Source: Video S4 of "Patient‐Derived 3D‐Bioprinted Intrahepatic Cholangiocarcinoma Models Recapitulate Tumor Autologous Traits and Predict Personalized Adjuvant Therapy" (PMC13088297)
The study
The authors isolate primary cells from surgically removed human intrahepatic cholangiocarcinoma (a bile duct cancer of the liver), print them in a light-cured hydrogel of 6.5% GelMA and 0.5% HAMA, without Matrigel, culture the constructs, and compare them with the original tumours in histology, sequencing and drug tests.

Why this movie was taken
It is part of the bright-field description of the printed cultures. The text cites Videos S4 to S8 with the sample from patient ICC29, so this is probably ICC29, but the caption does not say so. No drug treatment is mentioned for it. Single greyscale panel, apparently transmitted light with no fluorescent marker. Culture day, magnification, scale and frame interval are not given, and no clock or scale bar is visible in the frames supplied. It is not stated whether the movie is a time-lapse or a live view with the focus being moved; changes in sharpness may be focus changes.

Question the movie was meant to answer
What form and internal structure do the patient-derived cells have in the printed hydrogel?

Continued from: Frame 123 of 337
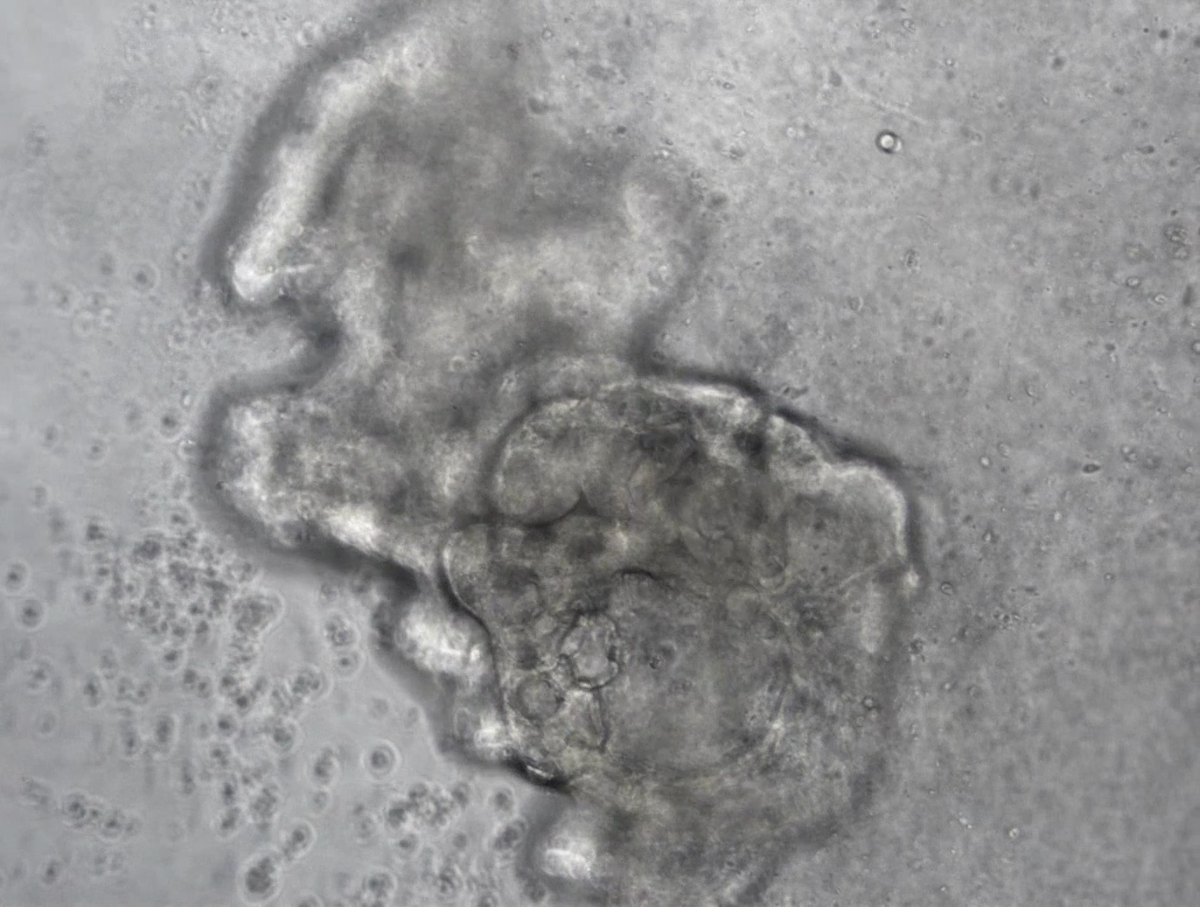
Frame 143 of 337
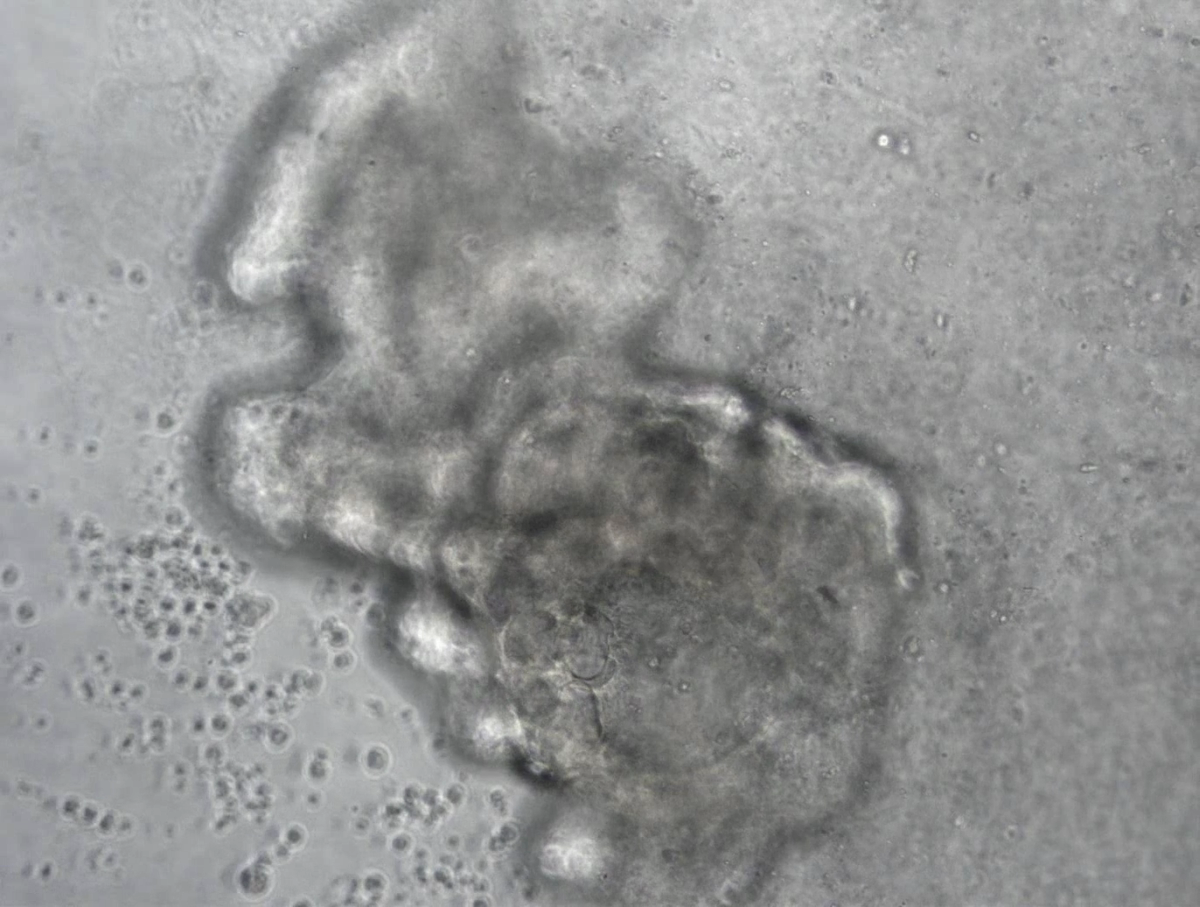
The tumour tissue again stays in place without growing. The focus moves in small, even steps past the nest of small compartments and shows how deep each part reaches. The clearest compartment loses its beaded outline and keeps a thin, smooth arc along its lower edge, so the beads belong mainly to the level just passed. This weakens my miniature-gland reading: a thin-walled cyst or large vacuole with small bodies against it now fits as well. A rounded neighbour toward the outer margin becomes clearer, and the partition running down from the nest persists, so the compartments probably stack through depth.

The pointed cusp blurs into a dark band and the large cyst's wall fades, as the focus leaves these folds. A few small round bodies sharpen in turn within the large cyst's outline; they may be shed cells or debris inside it, or objects above or below. Many more sharpen outside the tissue, some clumped, with no visible spreading or processes, and a few overlie the lobe below the cleft. They are probably loose single, shed or dead cells near this level; overlap with the blurred lobe does not show that they join its epithelium.

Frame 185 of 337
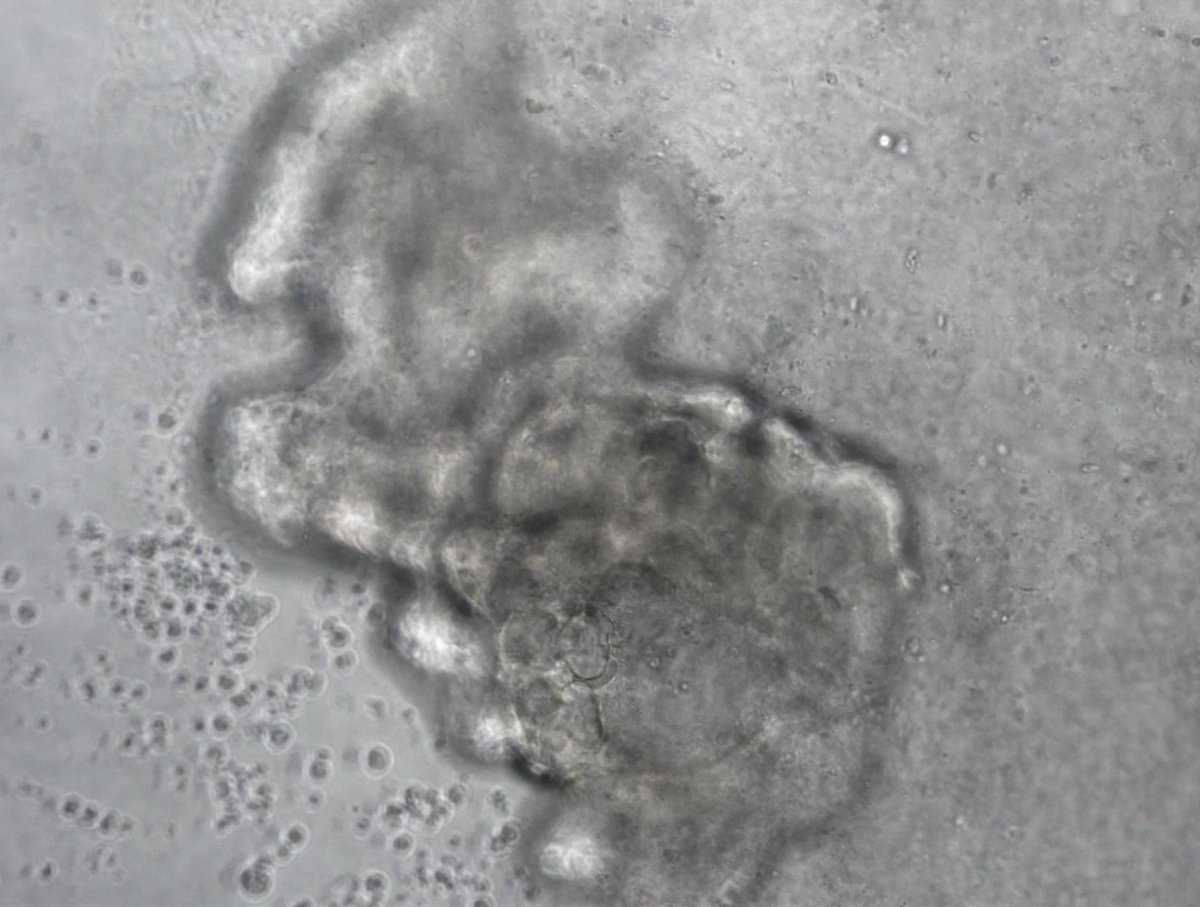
The tumour tissue again shows no growth or movement, and the focus now reverses, which tests the earlier readings. It passes beyond the nest, comes to rest by about frame 170 and stays until 180, then steps back by 185 to the level of frame 140. The compartments come back in the same places with the same outlines, so their fading was optical and they are stable structures, not vesicles forming or bursting.

At the far level the nest loses its walls and only fine granules and small bodies remain, while the upper unit's arc also fades. The nest therefore probably spans a limited depth, which narrows my earlier suggestion that its compartments stack through the tissue. The loose round bodies are now at their sharpest, nearly all in one plane, with a row of them overlying the lobe below the cleft while that lobe's own wall is badly out of focus. They therefore form a flat layer away from the lobe's wall, probably unattached cells or debris settled on a surface. On return, the clearest compartment has a nearly closed, thin outline with small bodies crowded along part of it, and thin-walled neighbours share partitions with it. This favours a small cyst or vacuole with attached cells or debris over a complete ring of cells. Whether it is a true lumen still needs polarity markers.

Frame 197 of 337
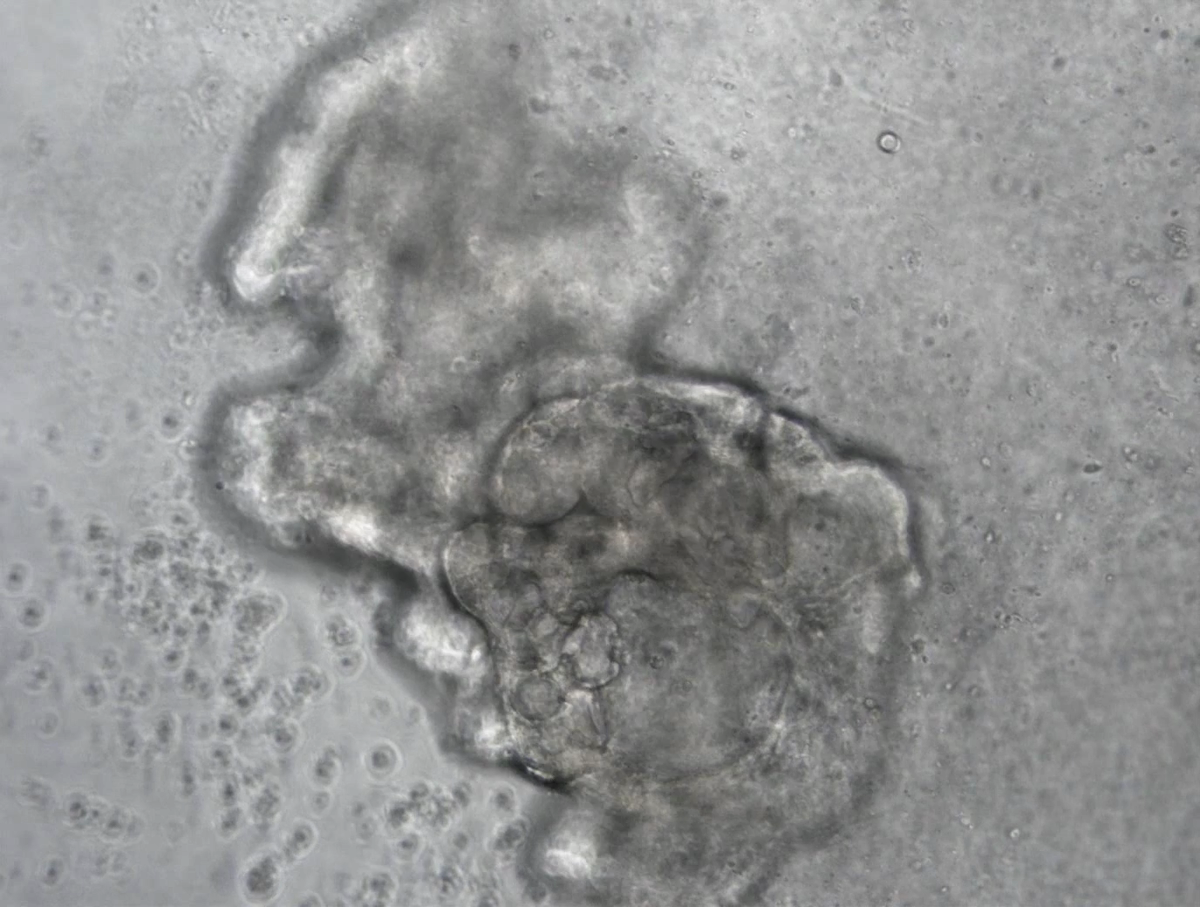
The tumour tissue still does not grow or move. The focus continues back in several similar steps, and the returning folds test how stable the epithelium is. The upper unit's border again forms two convex curves meeting at a pointed cusp, and the shared wall around the nest sharpens into one continuous line. Both match the earlier pass, as expected of a lasting fold held by cell–cell adhesion.

The clearest compartment regains small bodies around much of its rim, so I soften my last note: a partial lining of cells again fits, alongside attached debris. Their similar arrangement on both passes makes active blebbing of a dying cell less likely, though the elapsed time is unknown. Below it, a neighbour closes into a smooth, thin-walled ring, probably a small cyst or vacuole. The loose bodies outside blur as these walls sharpen, which fits a settled layer at another level.

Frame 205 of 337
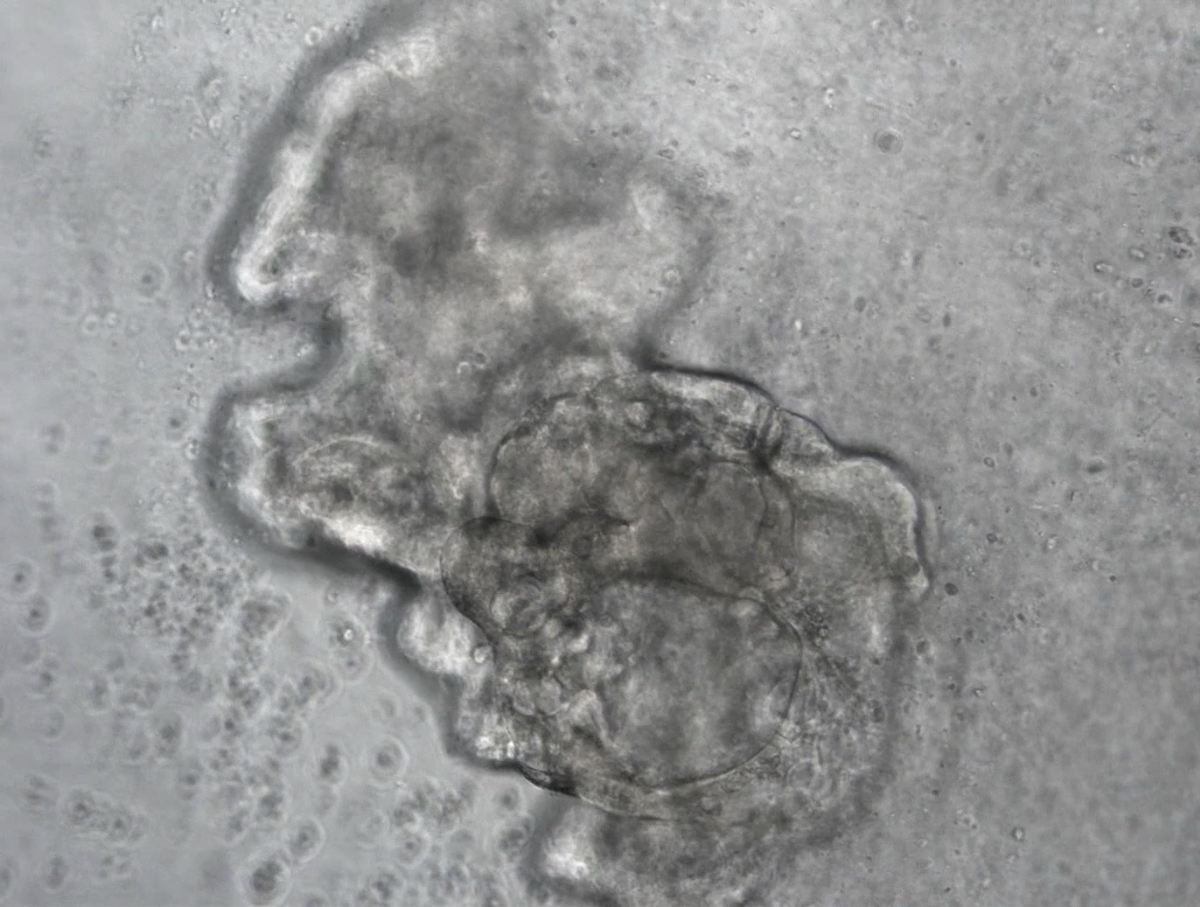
The tumour tissue still does not grow or move. The focus keeps returning in even steps, and the large lower cyst proves to be the most complete closed unit here. Its thin wall sharpens into a nearly unbroken curve while the small nest and the cusp beside it blur. The same outline on both passes supports a stable epithelial cyst, although the mottled interior could still be retained material or cells above and below.

Between this cyst and the outer margin lies a granular zone with fine lines fanning out from the cyst's flank. These may be cells or folds pressed and stretched around it; fibres or stromal cells carried over from the tumour are possible, but nothing here identifies them. A second rounded boundary appears on the flank side of the upper unit, so that unit probably contains or overlaps another compartment. Near the shared wall, oval outlines sharpen as the nest's clearest compartment fades, so the nest's members sit at staggered depths.

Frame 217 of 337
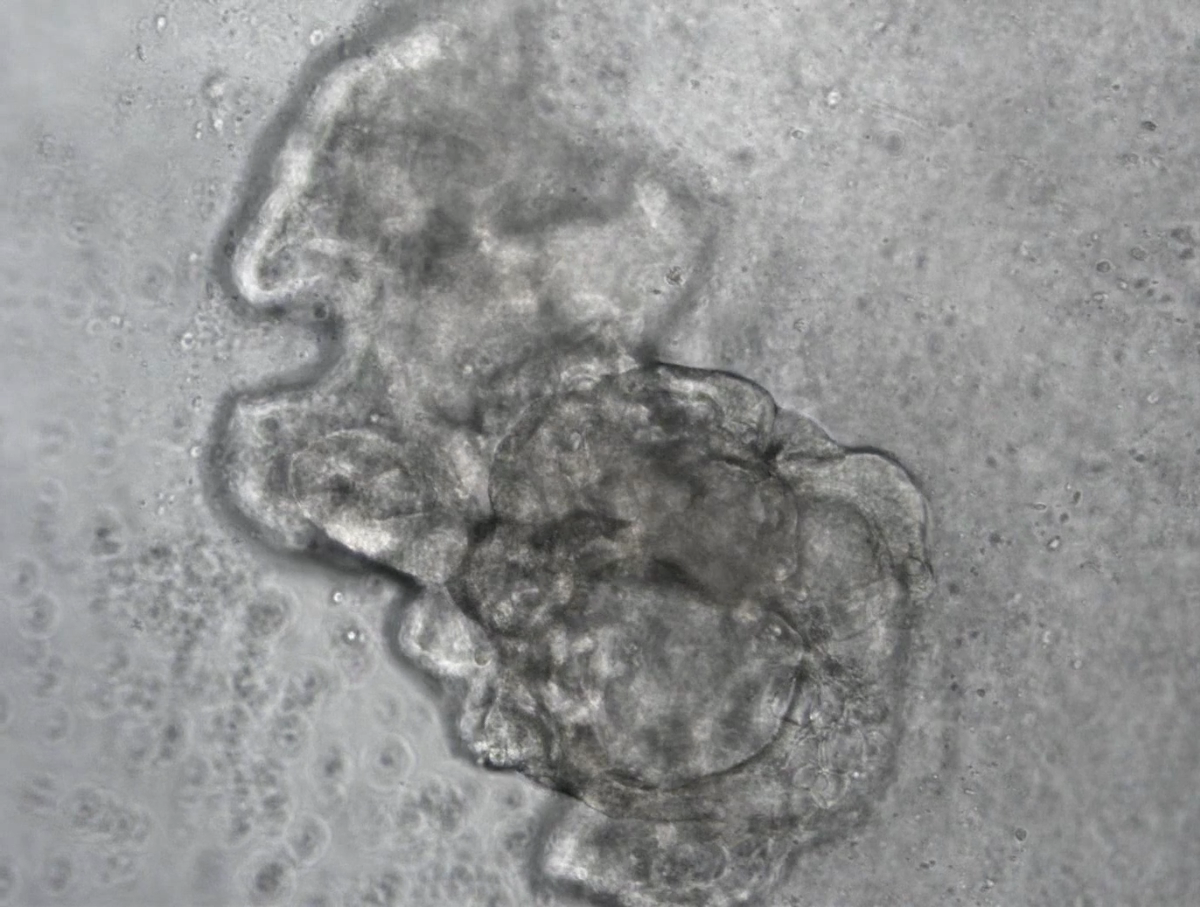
The tumour tissue still does not grow or move. The focus returns further in gradually smaller steps and brings back the cluster of chambers seen early in the movie. The granular zone beside the large cyst resolves into small, pale, rounded compartments with thin partitions. I therefore correct my last note: the fanning lines were probably the edges of these chambers and folds between them, which weakens the case for fibres or stromal cells. Small lumens and swollen, vacuolated cells both remain possible.

Between the upper unit and the flank wall, a smooth curved boundary now outlines a paler, rounded chamber. This makes a separate neighbouring cyst more likely than a mere overlap, although its contents are unproven. The lobe below the cleft also regains its oval inner boundary around a textured interior, so that nested arrangement is a lasting structure, either a packed gland or a cell nest. The nest's shared wall blurs, placing it at a different level from these chambers.

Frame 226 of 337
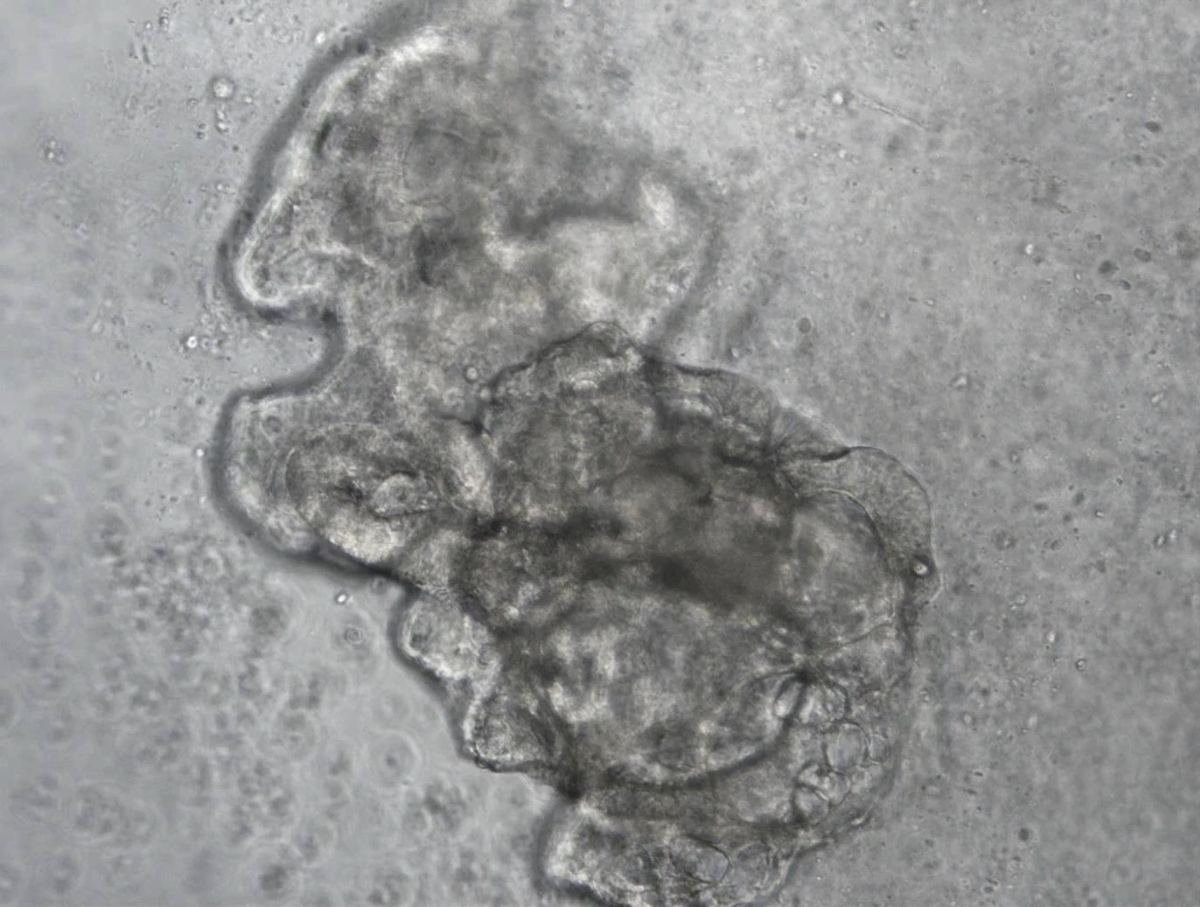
The tumour tissue still does not grow or move. The focus returns further, mostly between frames 220 and 226, and confirms that the lobe below the cleft holds a nested structure. A small, pale, sharply bounded body reappears inside its oval inner boundary, as on the first pass, so it is lasting rather than a passing vesicle. Its outline is less regular than a simple ring, which fits a small, uneven lumen or a clump of shed cells at least as well as a single vacuole.

The chambers beside the large cyst sharpen into oval, thin-walled units sharing partitions, strengthening the cluster reading; swollen cells remain possible. The dense mass gains a peaked, crumpled upper edge where it overlaps the paler lobe, while the upper unit's smooth arc fades. Fine creases also radiate from the flank notch, probably a flexible epithelial sheet puckering where rounded units meet. Whether these cells pull on it actively cannot be told without visible motion.

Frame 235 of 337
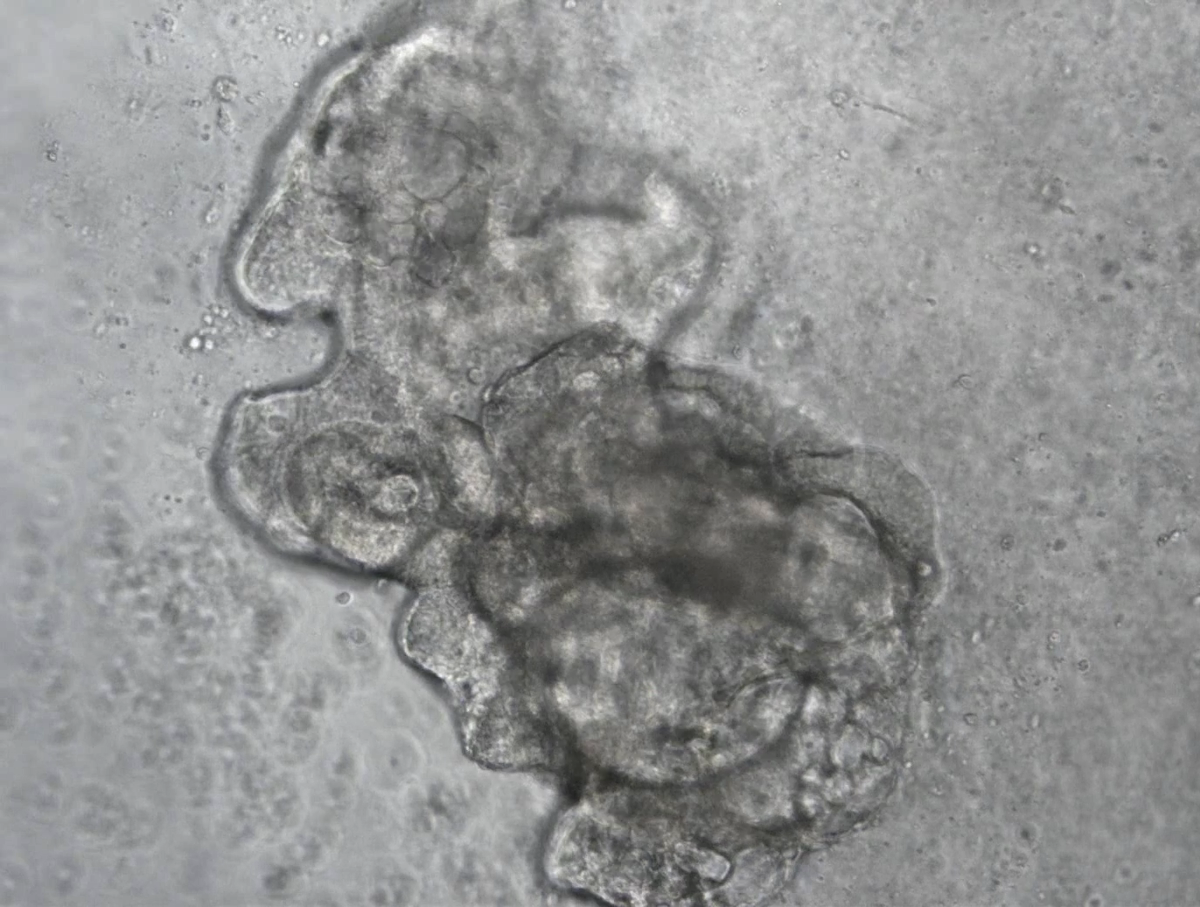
The tumour tissue still does not grow or move. The focus returns further, mostly between frames 229 and 235, and again reveals the thin-walled compartments in the upper lobe. They lie where they did on the first pass, so they are lasting structures. Their shared partitions meet at angles around rounded to polygonal spaces, as in a foam, which fits small cysts or swollen cells pressed together. One angular compartment is darker than its neighbours, perhaps because its contents differ or because more tissue lies above or below it.

The body nested below the cleft now has a nearly circular rim, so I correct my last note: its uneven outline belonged to one level, and a small lumen, vacuole or rounded cell fits better than a clump. Just inside the dense mass's upper edge, rounded outlines appear, probably cells or small vacuoles in or beneath its wall. The chambers beside the large cyst and the flank creases blur, placing them at another depth.

